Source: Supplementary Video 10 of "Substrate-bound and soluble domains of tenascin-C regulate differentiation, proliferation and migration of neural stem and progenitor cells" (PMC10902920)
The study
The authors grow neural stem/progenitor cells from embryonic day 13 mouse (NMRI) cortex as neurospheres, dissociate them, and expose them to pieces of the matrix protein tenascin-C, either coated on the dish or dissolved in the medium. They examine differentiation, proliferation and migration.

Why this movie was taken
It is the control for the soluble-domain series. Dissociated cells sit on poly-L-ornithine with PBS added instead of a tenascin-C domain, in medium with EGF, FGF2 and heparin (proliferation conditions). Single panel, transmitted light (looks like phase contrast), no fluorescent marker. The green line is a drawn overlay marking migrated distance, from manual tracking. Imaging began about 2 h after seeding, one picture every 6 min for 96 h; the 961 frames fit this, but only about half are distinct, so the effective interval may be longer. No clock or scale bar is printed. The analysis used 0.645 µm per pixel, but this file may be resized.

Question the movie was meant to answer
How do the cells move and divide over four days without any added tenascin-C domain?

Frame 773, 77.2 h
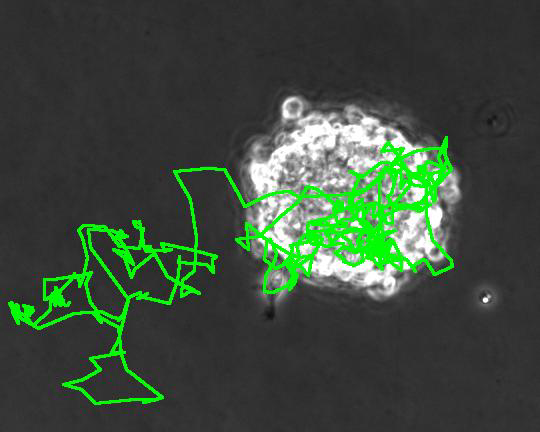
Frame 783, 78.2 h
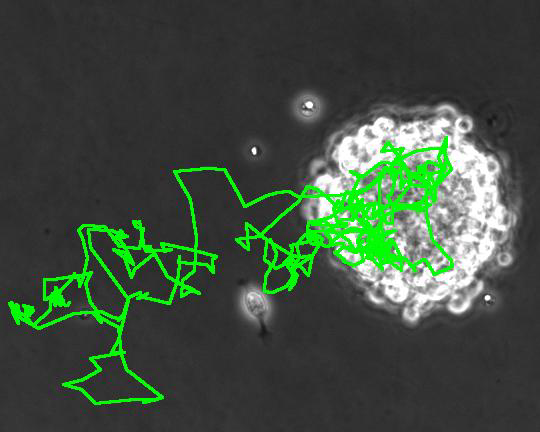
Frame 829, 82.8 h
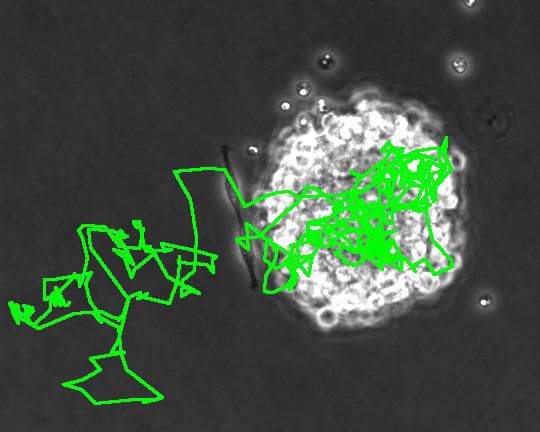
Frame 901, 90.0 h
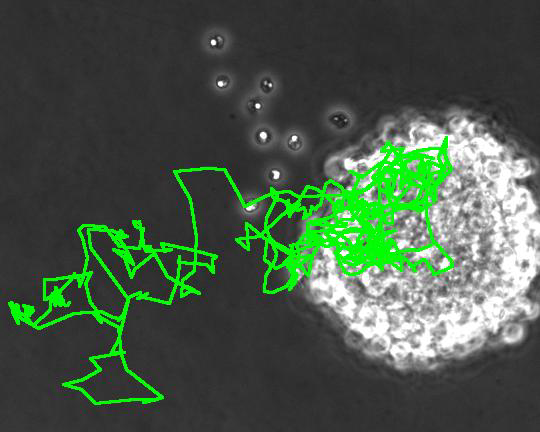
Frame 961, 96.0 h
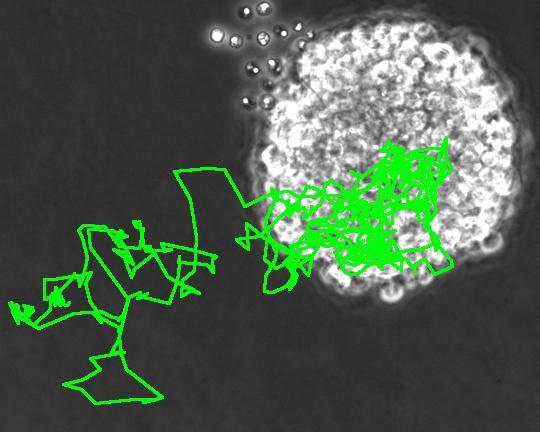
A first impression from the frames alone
Late growth is close to what division alone could supply, unlike the sparse early divisions. My rough reading of the sheets gives an outline about 1.9 times larger in area from 77 to 96 h. For a true sphere that means roughly 2.6 times the volume in 19 h. Removing the small aggregate captured at 85.5 h, under a tenth of the sphere's volume by its diameter, still leaves a doubling time near 15 h. That is near the cycle length known for cortical progenitors of this age, so nearly all cells would have to be cycling with little loss, although small, probably dead bodies accumulate. In the first 24 h only three divisions were seen among about fifteen cells. Either proliferation rises strongly inside aggregates, or flattening, loosening or swelling inflates the outline. The reported rise of about a quarter, mostly at 91-94 h, is too fast for division alone if it is real, but the sphere touched the field edge at 90-90.5 h, so part may be cropping.

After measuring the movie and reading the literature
Late neurosphere growth fits ordinary division plus fusion
In one film, one ball of mouse brain stem cells nearly doubles its outline in its last 19 hours; this would fit cells doubling about every 15 hours plus one small ball fusing in, but cells and height were not counted or measured.

What this film cannot show comes first: it has no nuclei, no height and no label for dividing cells, and one sphere in one movie carries the whole result. Of five other movies opened, none allows the same measurement.

Neurospheres enlarge by dividing and by absorbing neighbours. In this sphere projected area rises 1.83-1.90 fold from 77 to 96 h in uncropped frames. If shape is conserved, and after removing the one captured aggregate (9-11% of volume), the volume doubles in about 15 h, as the first reader estimated. The spurt at 91-94 h is mostly truncation at the field edge (frames 901-923) and debris absorbed by loose outlines. A smaller rise at 93.2-93.8 h, in uncropped frames, remains unexplained, and growth is uneven: area doubling is 36 h at 87-90 h, with very wide error, and 17 h at 92.5-96 h.

Fusions give an indirect test of flattening. With fixed height areas would add; with conserved shape areas to the power 1.5 would add. In three of three fusions the relaxed outline lies nearer conserved shape. The fit is not perfect: one value falls 2-6% below the prediction, one is up to 8% above after halo correction, and if no growth is allowed the halo-corrected margin over fixed height is only 4-5% in two of three. The growth allowance itself assumes a sphere. Compaction could mimic the result, a dome would pass, and nothing tests the period after 88 h.

The contrast with sparse early divisions is not established. I resolved two clear divisions in five usable crops, not a full count, and the authors state that divisions inside sphere-like formations were undetectable. Within the sphere, apparent volume doubling time falls from 26 h (46-63 h) to 14.5 h (72-85 h). Both windows concern an aggregate, so aggregation alone is not the explanation. The nearest paper opened, from the same laboratory, tracked spinal-cord progenitors in monolayer and found cycles of 23-27 h in the second generation, 15-18 h in the third and about 16 h later. Fusion as a contributor to sphere size is also established.

I judge ordinary division plus one fusion the best reading at about 75%, for this sphere only. Seen: outline growth, fusion and cropping. Untested: cell number, height, cycling fraction, loss and any cause of the acceleration. Of the source paper I opened Figs 9 and 11 and the first part of the supplement; Table 7 was not displayed. Neither figure plots sphere growth.

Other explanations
(1) Flattening/spreading inflates the outline. Against: 3 of 3 fusions, rounding up within about 2-4 h. For: no height data, no fusion test after 88 h, thin margin under the halo-corrected no-growth version. Main cause about 12%; minor contributor about 30%.
(2) Cropping/debris makes all the growth. Explains much of the 90-94 h step, but uncropped frames still give x1.83-1.90. <3%.
(3) Further unseen fusion. The sphere stays in view apart from partial cropping; single cells lie beside it and some seem to join, uncounted. About 5% as main cause.
(4) Swelling, looser packing or larger cells. Not testable here. About 5%.
(5) Extra proliferation because cells are in an aggregate. The apparent DT falls from 26 to 14.5 h, but the body was an aggregate in both windows, and size, age, generation, shed dead cells and new founders are confounded in 1 sphere. Not exclusive of the main reading; about 7% beyond the known generation effect.

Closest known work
Nearest, PMC6078350 (May et al. 2018; opened): same lab, E15 mouse spinal cord progenitors, EGF or FGF2 separately, 96 h phase time-lapse, single-cell trees. WT cycle falls from generation 2 to 3, 27 to 18 h (EGF) and 23 to 15 h (FGF2), then 16 and 15.5 h (EGF, generations 4 and 5). Same: slow then fast, in the range of my 26 and 14.5 h. Differs: spinal cord, monolayer, direct cell tracking. Left as new: only an indirect volume curve from one cortical neurosphere.
PMC3367915 (opened): neurospheres move and fuse, and it cites that proliferation alone cannot account for final size. Differs: no growth curve.
PMC7101018 (opened): neurospheres 50-100 µm at 7 DIV; no kinetics in the passages read.
PMC3016423 (not opened; abstract opening only): model of sphere-assay fold expansion.
Mori et al. 2006 on neurosphere size and growth rate: title seen only in PMC3367915's reference list; untested lead that bears directly on the novel case.

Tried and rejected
Local-variance mask left holes under the green track; hull and trimmed ellipse were pulled out by debris after 90 h. Replaced by half-height brightness mask with opening, checked on overlays. Fixed-height disc disfavoured in 3 of 3 fusions, with the weak margins stated. Replication in Video 8 failed because of cropping. A full count of first-day divisions failed: only 5 of 8 crops usable. Absolute cell number not given: pixel size of this file is uncertain.

